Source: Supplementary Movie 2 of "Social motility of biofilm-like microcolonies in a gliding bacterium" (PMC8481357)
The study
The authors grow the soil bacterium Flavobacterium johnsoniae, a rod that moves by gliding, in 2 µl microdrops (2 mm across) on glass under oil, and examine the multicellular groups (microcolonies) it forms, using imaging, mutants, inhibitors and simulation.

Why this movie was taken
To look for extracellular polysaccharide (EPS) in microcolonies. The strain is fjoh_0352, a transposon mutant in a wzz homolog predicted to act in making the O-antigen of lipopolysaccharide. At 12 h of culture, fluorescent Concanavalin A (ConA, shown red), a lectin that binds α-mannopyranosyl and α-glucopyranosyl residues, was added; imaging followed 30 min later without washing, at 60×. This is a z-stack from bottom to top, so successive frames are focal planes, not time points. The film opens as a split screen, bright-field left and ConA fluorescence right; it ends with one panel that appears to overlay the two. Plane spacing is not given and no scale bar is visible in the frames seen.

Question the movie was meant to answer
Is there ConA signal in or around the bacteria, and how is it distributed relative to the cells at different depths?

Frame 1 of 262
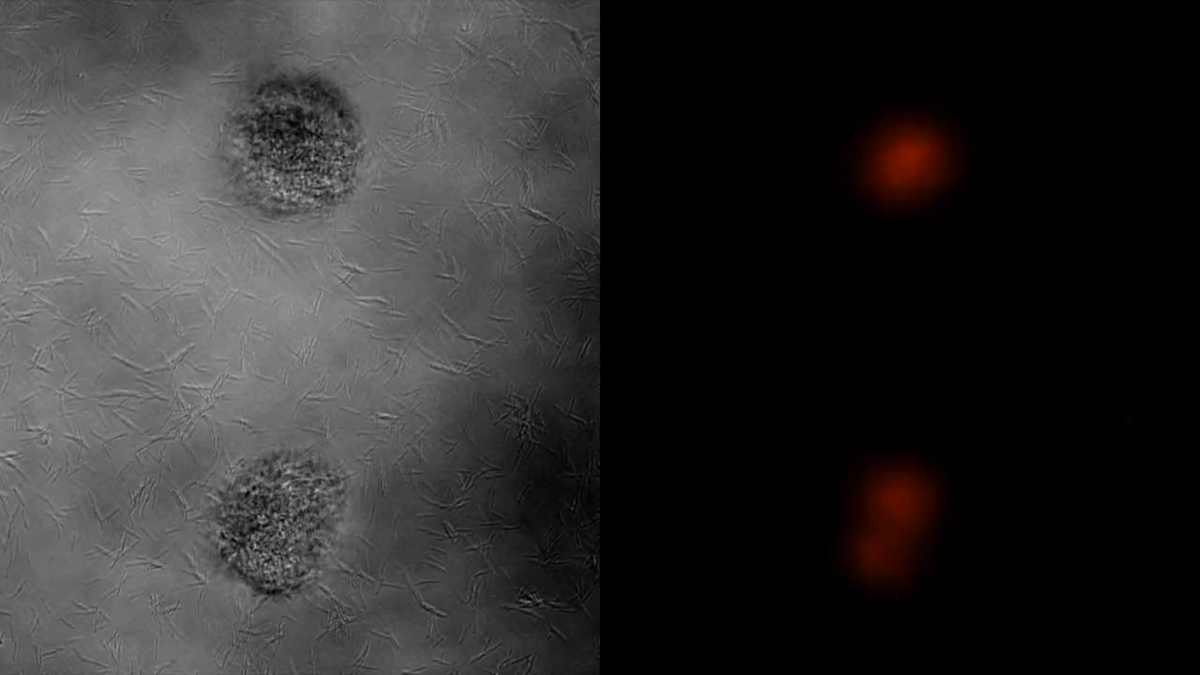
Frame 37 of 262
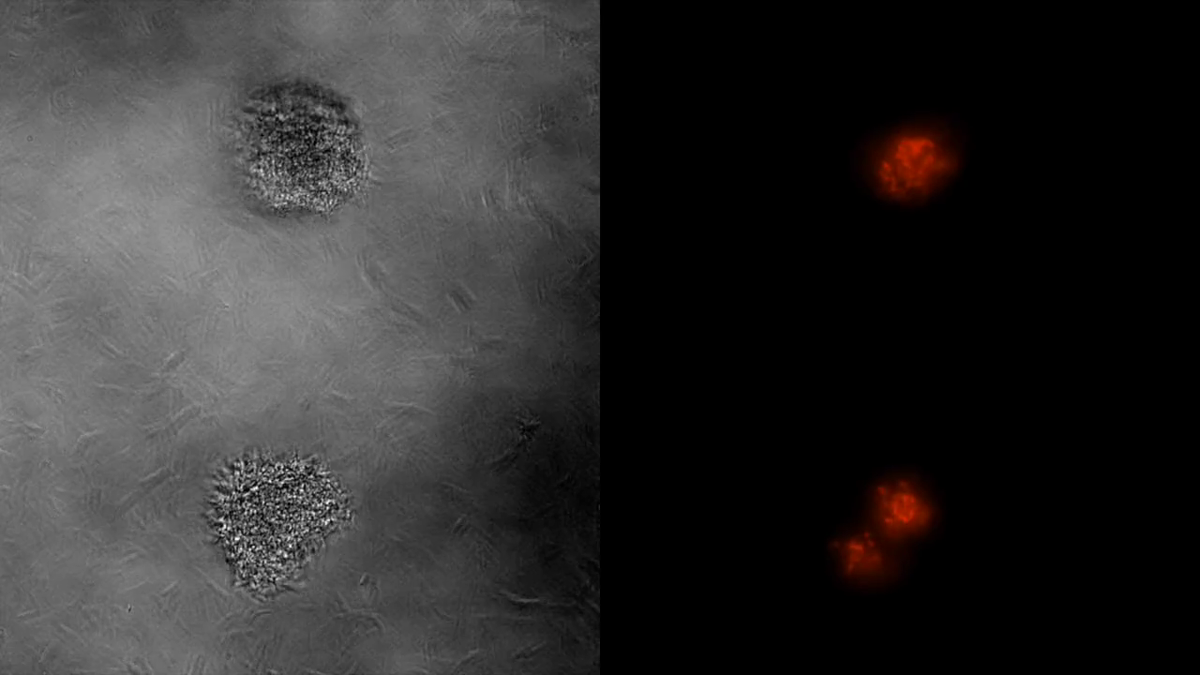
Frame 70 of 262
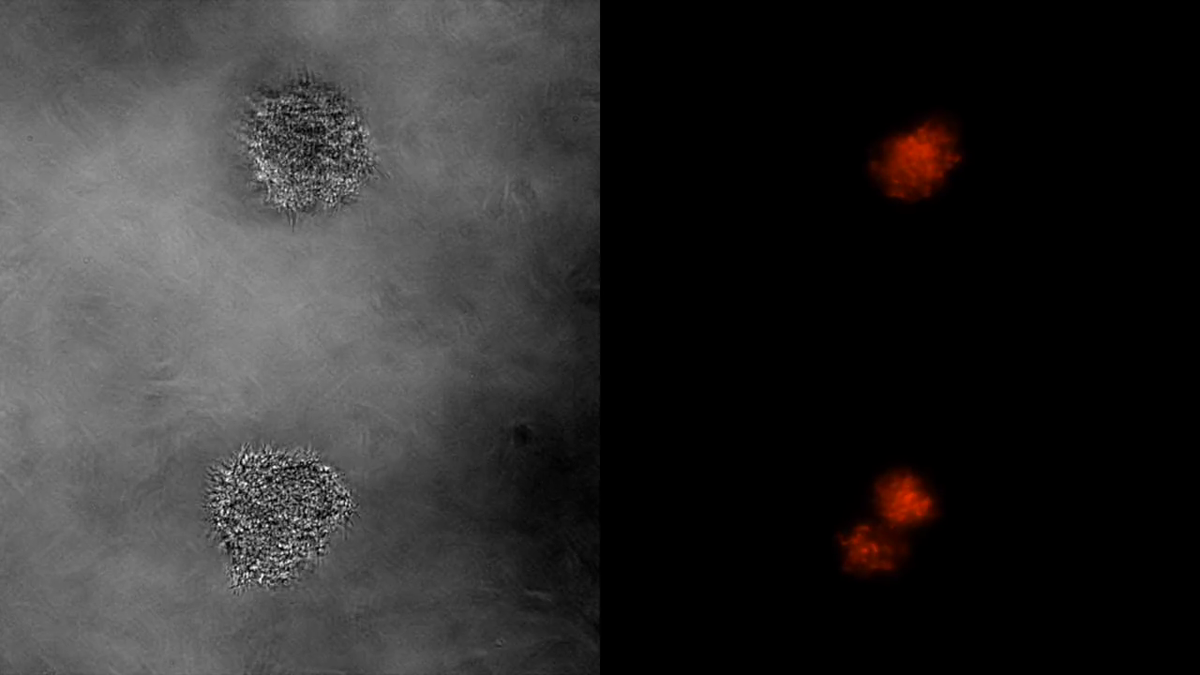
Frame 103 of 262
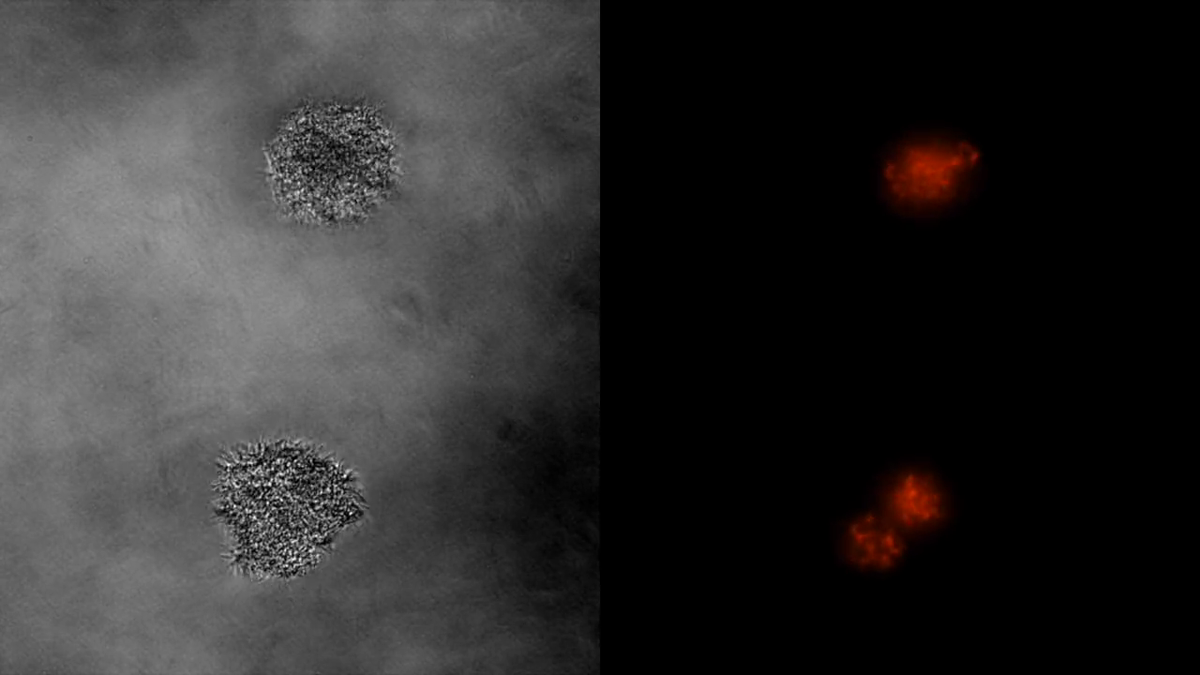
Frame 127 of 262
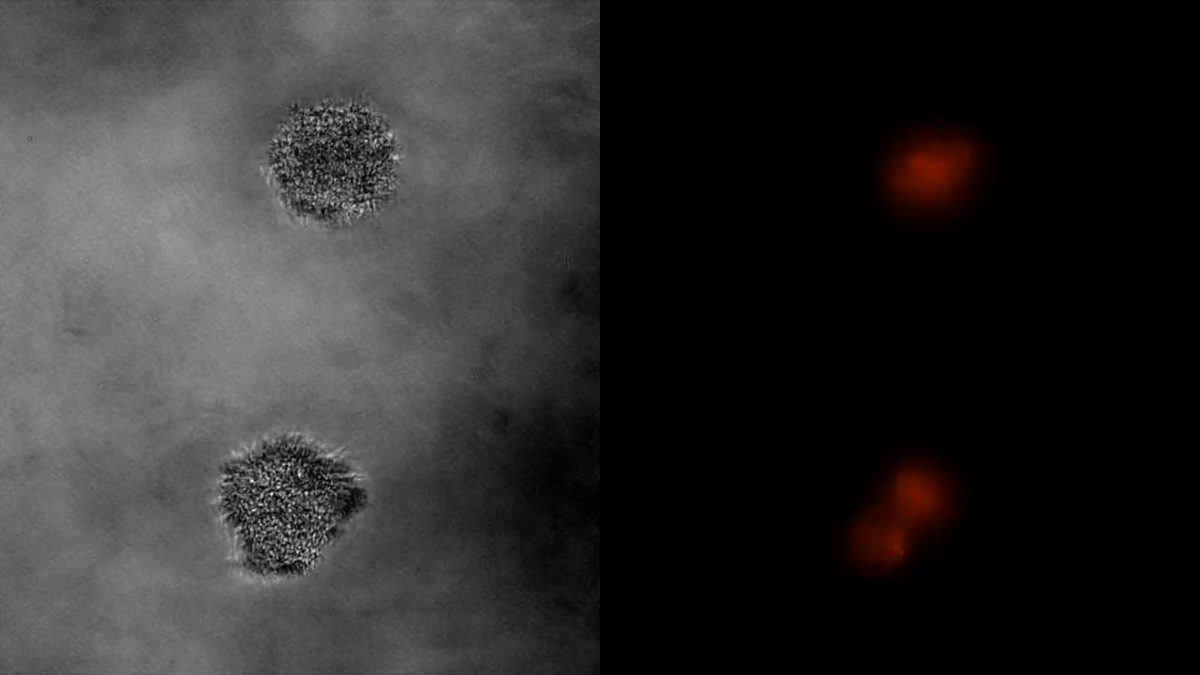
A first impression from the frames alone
Deposit shifts only about half as far as the cells around it and becomes nearly centred higher up. Seen in frames, by eye: from the lowest to the highest plane the cell outline shifts sideways by very roughly a quarter to a third of the colony width, while the ConA mass shifts about half as far. The deposit is clearly off-centre at the base (frames 1, 132), with an unlabelled flank opposite, but sits close to the middle at the top (frames 127, 258). This weakens the earlier notes' statement that the deposit simply travels with the cells. Established: a rigid body moving sideways would carry both channels equally, if they were recorded together at each plane. Inference: the cell shell may lean, roll or slide over a core that moves less, or an oblique core may cross the colony. Main artefact explanations are widefield blur, which averages the deposit over depth, and recording the two channels as separate stacks while the colony moved.

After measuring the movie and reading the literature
Microcolony crawled while its depth stack was recorded
In one of two bacterial balls filmed from bottom to top, the sugar-stained core shifts about two-thirds as far as the cell outline; both balls were moving during the recording, so depth and time are mixed, and why that one core lagged cannot be told from this film.

The missing test comes first: nobody recorded the shell and core of these bacterial balls together at one fixed focus over time, so a true slip between them cannot be decided here.

The claim was that, going up through a microcolony of Flavobacterium johnsoniae, the ConA-stained core shifts half as far as the cells and becomes centred. In the single-cored colony the outline moves 36-41 pixels and the core 28: two-thirds to three-quarters, not half. The shortfall is horizontal only. The core changes side but ends only slightly more centred, 9-10 instead of 11-15 pixels off. In the two-cored neighbour, centroids suggested a lag too, but direct image matching on sharper planes finds core and cells moving alike. So the lag is sound in one of two colonies.

What is seen in both: they crawled during the stack. Small steps of outline and core agree at the same plane (r=0.60) in all four colony-axis series, while one colony's steps do not predict the other's. This argues against separate stacks and stage drift, although a weaker next-plane correlation (0.37) allows a short delay between channels. Core light is nearly constant through focus, and a simulated leaning core barely moves its light centroid, so most of the core's shift is movement in time rather than anatomy in depth. A bright-field film of the same strain at fixed focus shows an outline swinging by a similar fraction of its width, though the track is partly clipped.

What is untested is the 12-14 pixel remainder. It is not a gradual lean: the offset is steady over planes 0-13, then switches during a burst. I think the likeliest cause is that the outline favours the plane in focus while fluorescence sums all depths, in a colony that is not a perfect sphere. Evidence against me: the lag survives several outline methods and registration, and both outline edges moved, by 23 and 28 pixels, while the core's half-height edges moved 7 and 16. Real slip or rolling therefore keeps about an 18-20% chance, resting on one burst in one colony.

The paper already states that cores do not perfectly overlap the cell mass and that colonies migrate; wild-type Fig 1e shows no comparable shift by eye. Its supplement itself warns that centre of mass misleads when colonies change shape. The viewed review pages discuss ConA but not this. Motile shells around sluggish cores are known in gonococcal microcolonies, where whole-colony motion was subtracted first. Verdict: the depth trend is mainly an artefact of imaging a moving object; the residual lag is undecided.

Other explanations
Real shell-core slip or rolling in the upper colony: about 20%. For: abrupt, with the burst; both outline edges advance +23/+28 px while the core's 50% edges advance +7/+16 and its 20% edges +6/+21 px; ConA orientation drifts from about -46 to -18 degrees in planes 12-18. Against: 1 of 2 colonies, one burst, core keeps up in y, blur also widens the core, no fixed-plane record.
Static lean or oblique core as the cause of the ConA shift: disfavoured (about 5%) by the simulation and flat offset over planes 0-13. A bulge of the upper cell section could still supply the leftover and belongs to the best explanation.
Channels recorded as separate stacks: about 5%; lag-0 correlation argues against it. Against me: lag +1 also correlates (r=0.37), so a within-plane delay is possible, and the acquisition order is not stated in the passages read.
Stage drift or common oblique illumination: about 5%; the two colonies' steps do not agree (-0.35 to 0.12). Local refraction is not tested.

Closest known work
Nearest: PMC8481357 (opened, source): same moving colonies, cores not fully overlapping the cell mass. Left as new: only the plane-by-plane lag in one colony, cause unknown. 
PMC6224386 (opened, passages): Neisseria gonorrhoeae microcolonies with a motile outer layer and much less motile core, from tracked labelled cells, with whole-colony translation subtracted; different organism and motor, no matrix core. 
PMC8132470 (opened, passages): model agreeing that boundary cells are more motile. 
PMC10936215 (opened, passages): later zorb paper, restates the EPS core; no core displacement in those passages. 
PMC7918930, PMC8269157 (abstracts only): matrix in spreading agar colonies.

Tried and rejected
My first reading that both colonies lag was withdrawn after direct registration: only 1 of 2 does on sharper planes. Edge blur as the sole cause was weakened by both edges moving. High-pass 'sharp' ConA centroid too noisy, jumps up to about 28 px. Steepest-edge fit unstable at the blurred base (x offset -1 to 11 px in planes 0-2). Steady lean rejected: offset flat, then switches. Overlay as an independent repeat rejected. Movie 10 track is clipped at the left in about half the frames (63 of 120 usable) and partly reaches the crop top; in usable frames the centroid swings 44 px in x on a mask about 155 px wide, only a rough scale and its frame interval is unclear.

